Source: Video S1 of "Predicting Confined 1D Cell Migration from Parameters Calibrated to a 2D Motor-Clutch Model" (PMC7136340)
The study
The authors put human U251 glioma cells into microfluidic devices with narrow, straight channels moulded in PDMS and bonded to glass, track their nuclei, and compare the tracks with a computer simulation of cell migration whose parameters were measured on flat, unconfined gels.

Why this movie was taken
It is part of the basic description of cells in the channels; no drug treatment is stated for it. The device channels are 12 µm wide and 5 µm high and lead out from inlet ports where cells are seeded. Grey is transmitted light (phase contrast); blue is a live-cell nuclear dye (NucBlue). There is one panel, with the channel running horizontally; the side on which the inlet lies is not stated. Images were taken with a 20× objective every 5 min, and the printed clock runs from 0 to 245 min. Scale bar 50 µm; pixel size 645 nm.

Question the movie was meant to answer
How do the cell's shape, the position of its nucleus and the nucleus's size and shape behave over time inside a confining channel?

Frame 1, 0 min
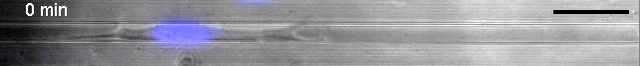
A single U251 glioma cell is stretched along a channel 12 µm wide and 5 µm high, so it can extend and pull only along one axis. Such cells normally move by polymerising actin at protrusions, gripping the walls through integrin-based adhesions (the molecular clutch) and pulling with myosin II. The nucleus, the largest and stiffest organelle, is carried by the balance of forces from the two ends. The experiment asks whether that machinery, measured on flat gels, also accounts for movement here, and how the nucleus fares under squeezing.

At 0 min the cell is already fully confined and spread. NucBlue marks an elongated nucleus spanning the channel from wall to wall, its long axis along the channel; the walls are probably limiting its width. Its apparent length, roughly 40 µm, is likely inflated by glow, since the dye signal also spills past the walls. Thin cytoplasm extends both ways: a process reaching some 70 µm to the right, ending in a phase-bright tip, and a seemingly shorter, tapering one to the left, so the nucleus sits off-centre. The longer process may be the leading one, but one frame cannot show direction. A second nucleus, outside this channel, belongs to another cell.

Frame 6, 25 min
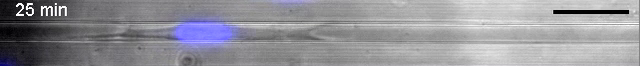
The cell is migrating to the right, so the longer process is its leading one, as suspected. Over 25 min the nucleus advances about 14 µm, faster in the first 15 min (roughly 0.7 µm/min) than in the last 10 (about 0.3). The phase-bright concave front gains about 12 µm, so front and nucleus travel as a unit with their spacing almost unchanged. The trailing process barely moves: its constricted, wall-attached region stays put while the nucleus pulls away, thinning and lengthening the cytoplasm behind it.

This fits actin-driven extension at the front, with forward tension carrying the nucleus while rear adhesions still hold. Rising tension in the stretched tail could explain the slowing, though this is a guess. The nucleus keeps its length within measurement error, so moving causes no obvious further deformation. The neighbouring cell's nucleus moves the same way, about 25 µm; both may be leaving the inlet.

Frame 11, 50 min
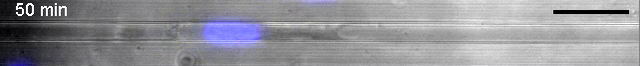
The cell's rear lets go, and the nucleus jumps forward. Until 45 min the front keeps extending, about 18 µm in 20 min, while the nucleus creeps only about 8 µm (0.4 µm/min), so the cytoplasm between them lengthens by some 10 µm. The tail stays anchored and thinly drawn out. Between 45 and 50 min the thin tail disappears, a blunt, rounded rear edge appears about 20 µm behind the nucleus, and the nucleus moves about 11 µm (2 µm/min). The front hardly advances then, so the nucleus regains its earlier spacing from it.

This supports the guess that tail tension was slowing the nucleus. Probably rear adhesions failed, and stored elastic tension plus myosin contraction pulled the cell body forward. Faint material where the tail was held may be left-behind membrane. Front and nucleus are thus less of a unit than I said: they advance out of phase. The nucleus keeps its length, about 38 µm, but its tapered rear becomes blunter, consistent with relief of backward pull.

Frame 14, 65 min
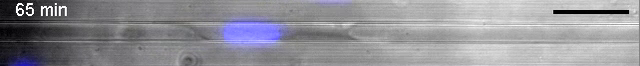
The recoil after rear release carries on for about one more frame, then the cell returns to steady migration. Between 50 and 55 min the nucleus advances another 8 µm or so (about 1.5 µm/min) while the front gains only 2–3 µm, shortening the cytoplasm ahead of it by roughly 5 µm. From 55 to 65 min nucleus and front move in step at about 0.5 µm/min, their spacing steady near 45 µm. The stored tension has probably been spent, leaving nuclear speed set by front extension.

The rear follows the nucleus instead of staying anchored, but it does not let go evenly. Its rounded edge becomes oblique by 60 min: one side sits about 10 µm behind the nucleus, while the other trails further back along the opposite wall. Adhesions there are probably still holding, too weakly to visibly slow the nucleus. The nucleus keeps its 38 µm length through both phases, so neither the jump nor the steady advance measurably stretches it beyond its confined shape.

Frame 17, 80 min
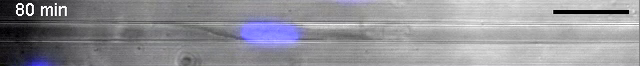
The cell keeps migrating steadily to the right while drawing out a new, one-sided tail. The nucleus advances about 12 µm in 15 min (roughly 0.8 µm/min, slightly faster than just before), with no jump. The rear margin stays attached along one wall, while its free side moves up almost to the nucleus, turning the oblique edge into a long, slanting wedge. Adhesions on the attached side are probably holding as the cell body is pulled away from them, yet the nucleus does not slow, so any drag is still small compared with the forward pull.

The concave phase edge gains about 10 µm, nearly matching the nucleus. Ahead of it, a thin, textured protrusion, probably an actin-rich lamella, now becomes clearer and reaches roughly 25 µm further. The "front" I tracked earlier is therefore probably the edge of thicker cytoplasm rather than the true leading edge. The nucleus remains about 39 µm long, so this asymmetric attachment does not measurably stretch it.

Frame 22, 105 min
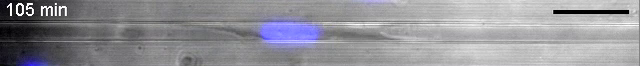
The cell keeps moving right but more slowly: the nucleus advances about 13 µm in 25 min (roughly 0.5 µm/min, down from 0.8), without a jump like the one at 50 min. The one-sided tail persists, its far end still held along the same wall while the nucleus pulls away, so the rear wedge becomes longer and shallower. Drag from these remaining adhesions is one explanation for the slowing; weaker pulling at the front is another, and the frames do not separate them.

The edge of the thicker cytoplasm gains about 9 µm, so the nucleus closes on it by a few micrometres. Ahead of it, the thin lamella seems to keep extending and a phase-bright curved margin sharpens, suggesting that actin-driven protrusion continues, though the faint tip is hard to place. The nucleus stays about 39 µm long, so the attached tail still does not measurably stretch it; the small slant at its ends is close to frame-to-frame variation.

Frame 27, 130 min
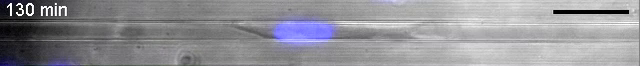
The cell's front pulls ahead of its nucleus again, while the thick part of the rear moves up gradually rather than snapping. The nucleus almost stalls from 105 to 115 min (about 2 µm, 0.2 µm/min), then speeds up steadily to about 0.6 µm/min by 130 min. The edge of the thicker cytoplasm gains roughly 20 µm in all, mostly after 115 min, against 9 µm for the nucleus, so the cytoplasm between them lengthens by about 11 µm. Renewed front extension probably raises forward tension and drags the nucleus along with a delay.

Behind it, the thick slanting wedge shortens and its root moves forward along the same wall, clearly so by 130 min. The tail has not let go, however: a thin strand of cell still runs back along that wall, to roughly 65 µm behind the nucleus. The wedge is therefore probably draining into the cell body, or losing its nearer adhesions, while the tail's far end still holds. That would explain why no stored tension is freed at once and the nucleus does not jump.

The nucleus stays about 39 µm long throughout. Neighbouring nuclei also move right, consistent with a shared direction of migration.

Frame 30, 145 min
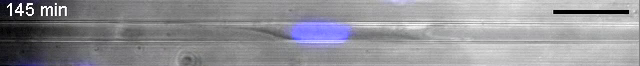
The nucleus keeps speeding up and begins to recover the distance it lost to the front. It advances about 11 µm in 15 min, with steps corresponding to roughly 0.5, 0.7 and then 1 µm/min, while the edge of the thicker cytoplasm gains about 8–9 µm. The cytoplasm ahead of the nucleus therefore shortens by only a few micrometres, which fits forward tension, stored during the earlier front extension, being spent on moving the nucleus.

The root of the slanting wedge moves up along the wall by about 7 µm until 140 min, roughly keeping pace with the nucleus. In the last 5 min the wedge becomes longer and shallower as the nucleus makes its largest step. Throughout, the thin strand behind the wedge stays attached to the wall some 65–75 µm behind the nucleus, so the tail as a whole is being stretched. The acceleration thus has no visible rear release behind it, and stronger pulling or contraction ahead of the nucleus is the likelier driver, unlike the jump at 50 min.

The nucleus stays about 39 µm long even while accelerating.

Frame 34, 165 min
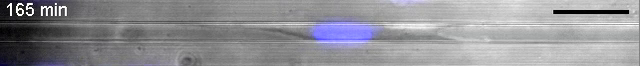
The cell settles back into fairly steady migration while its tail is drawn out ever longer. The nucleus advances about 14 µm in 20 min, in steps of 0.5 to 0.9 µm/min. The edge of the thicker cytoplasm gains only about 7–9 µm, so the nucleus recovers roughly 5–7 µm more of the distance it had lost to the front. Tension stored ahead of the nucleus is probably still being spent, more gently than before.

Behind the nucleus, the thick root of the wedge moves forward little and unevenly, and its slope varies between frames, partly with focus. The thin strand it tapers into remains attached along the same wall, and its far end has shifted forward by only about 10 µm, so by 165 min the tail reaches some 80 µm behind the nucleus. A few of its most distant adhesions may have failed, but most of the tail still holds, which should store more elastic tension. This drag does not visibly stop the nucleus, so the forward pull still exceeds it.

The nucleus stays about 39 µm long and spans the channel, showing no measurable stretching.

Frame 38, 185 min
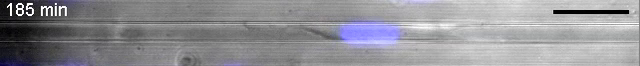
The cell keeps moving right, a little faster than before, and ends with a partial rear release. The nucleus advances about 17 µm in 20 min: roughly 0.8 µm/min until 175 min, 0.6 to 180 min, then about 1.3 in the last 5 min. Until 180 min the thin strand along the wall stays anchored, now about 90 µm behind the nucleus, the longest tail so far. In the last step its distant part disappears from the wall and its end recoils by about 30 µm, to a small curl some 60 µm behind the nucleus, while the thick wedge becomes shorter and steeper. The most distant adhesions have therefore probably failed, and the curl is the tail's retracting tip or its next point of attachment. The nuclear step is smaller than the jump at 50 min, so the nearer adhesions probably still carry much of the tension.

The edge of the thicker cytoplasm gains only about 7–9 µm, although it is faint by 185 min, so the cytoplasm ahead of the nucleus shortens by roughly 9 µm. Contraction or tension toward the front probably contributes too. The nucleus stays about 39–40 µm long.

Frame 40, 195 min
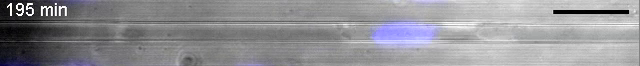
The cell's rear now releases fully, driving the largest nuclear jump so far: about 16 µm between 185 and 190 min (over 3 µm/min, against about 2 in the 50 min jump). In that step the slanting tail, its remaining strand and the curl all disappear from the wall, leaving a blunt, steep rear edge across the channel about 20 µm behind the nucleus. Probably the last one-sided adhesions failed together, and elastic recoil plus myosin contraction drove the cell body forward.

The whole cell body surges this time: the thicker cytoplasm's edge gains about 11 µm in the same step, while the thin leading edge ahead of it advances only a few micrometres. By 195 min the nucleus slows to about 1.1 µm/min, a decaying recoil like that after 50 min. Over the 10 min the nucleus gains 22 µm and the thicker edge about 15–17, so the cytoplasm ahead shortens by roughly 6 µm.

The nucleus keeps its length through the jump, but its rear end tilts: the corner beside the wall that had held the tail now leads the opposite corner by 3–4 µm. Loss of backward pull on that side would explain this, though the nuclear lamina and cytoskeleton are not labelled.

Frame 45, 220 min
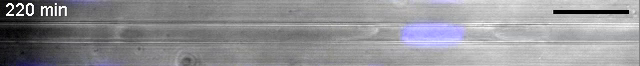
The cell spends what remains of its stored tension over about 15 min, then slows while a new tail forms on the opposite wall from the last one. The nucleus advances about 18 µm: 0.9 µm/min to 200 min, a second pulse near 1.3 to 205, 0.7 to 210, then about 0.4 on average. The recoil is therefore not a simple decay. By 200 min the phase-bright rear edge is already oblique. Its free side follows 11–15 µm behind the nucleus and keeps pace with it, while the other side lags and draws out along the wall, its far end fixed roughly where the rear had come to rest after the release. By 220 min this tail reaches some 40 µm behind the nucleus, and its drag may contribute to the slowing.

The edge of the thicker cytoplasm gains only 11–12 µm, so the cytoplasm ahead shortens by about 6 µm. With that reserve reduced, nuclear motion probably depends again on front extension.

The nucleus keeps its length at every speed; it only looks longer because its dye signal saturates over a brighter background. The tilt of its rear end lessens from about 4 to 2–3 µm. A neighbouring nucleus travels some 80 µm meanwhile, so speeds differ greatly between cells.

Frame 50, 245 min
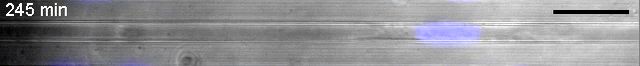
The cell builds tension again, with its new tail held behind and its front extending ahead. The nucleus advances about 10 µm in 25 min, at 0.4–0.5 µm/min until 235 min, then 0.3 and 0.2, with no jump. The faint edge of the thicker cytoplasm gains roughly 14 µm, so the cytoplasm ahead probably lengthens by a few micrometres, reversing the earlier shortening. Behind the nucleus, the rear edge becomes a long slanting wedge. Its far end stays put on the wall opposite the one that held the previous tail, while its free side moves up with the cell body. The remaining adhesions probably resist the forward pull, which could explain the late slowing.

This resembles the states before the 50 and 190 min jumps, so another release is plausible, but the movie ends without one. The tilt left in the nucleus's rear end by the last release has nearly gone, so that deformation was temporary. The nucleus still spans the channel and has not measurably lengthened. Over four hours, confinement sets a nearly constant elongated nuclear shape, while nuclear speed probably varies with front extension, tail attachment and release.

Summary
One U251 cell migrates to the right along its channel, carrying its nucleus about 171 µm in 245 min (about 0.7 µm/min on average). The walls limit it to one axis, and its parts advance out of phase. The thin leading edge advances about 160 µm at a nearly even pace, without jumps. The tail stays attached, the cell stretches, and the nucleus catches up when the rear yields. Between 45 and 50 min a thin tail releases and the nucleus jumps about 11 µm. From about 60 min a one-sided tail forms along one wall. Its thick root moves up from about 115 min, but a thin strand stays anchored and reaches about 90 µm behind the nucleus by 180 min. The strand's far end recoils about 30 µm by 185 min, and the whole tail releases by 190 min, with the largest jump (16 µm). From 200 min a new tail forms on the opposite wall.

In U251 cells in brain slices, inhibiting myosin at high doses or targeting integrins or CD44 slows migration (PMC11082118). In this paper's companion movie, a channel cell in 500 nM latrunculin A hardly moves while the vehicle-treated cell travels on, so actin assembly is probably needed. Nothing here labels these molecules, so stored elastic tension and adhesion failure are inferred from motion and shape.

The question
Partly answered, for one cell. The cell stays elongated, but its rear alternates between a drawn-out tail (0, 130, 180, 245 min) and a blunt edge (50, 190 min). From 50 min the nucleus lies nearer the rounded or thick part of the rear than the front, and its distance to the front varies with protrusion and release. The nucleus spans the channel and stays about 38–40 µm long throughout; its longer look after 195 min comes from signal saturation. Its rear end tilts by 3–4 µm after the 190 min release and straightens by about 230 min.

Dye glow limits length and hides width. Nuclear height and volume are not visible, and no unconfined cell is shown for comparison.

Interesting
1. The largest nuclear jumps coincide with tail loss (50 and 190 min), while the leading edge does not jump, suggesting that rear adhesions limit nuclear speed. The timing is clear, the cause only moderately so, with two full releases. Cut the tail by laser, or image paxillin while inhibiting myosin II.

2. The tail is one-sided along one wall (60–185 min), then along the opposite wall (200–245 min), although the channel is symmetric. The switch argues against a coating defect confined to one wall; chance survival of the last adhesions or an asymmetric rear cortex could explain it. I am confident of the switch, not its cause. Label adhesions and myosin II, and compare many cells.

3. The nucleus's rear end tilts after the 190 min release, its corner on the former tail's side leading, then recovers within about 40 min. Uneven rear forces could shear the nucleus, but the new tail on the opposite wall may help cause the tilt; confidence is moderate, from one event. Confocal imaging of a lamin or histone reporter with myosin II would test this.

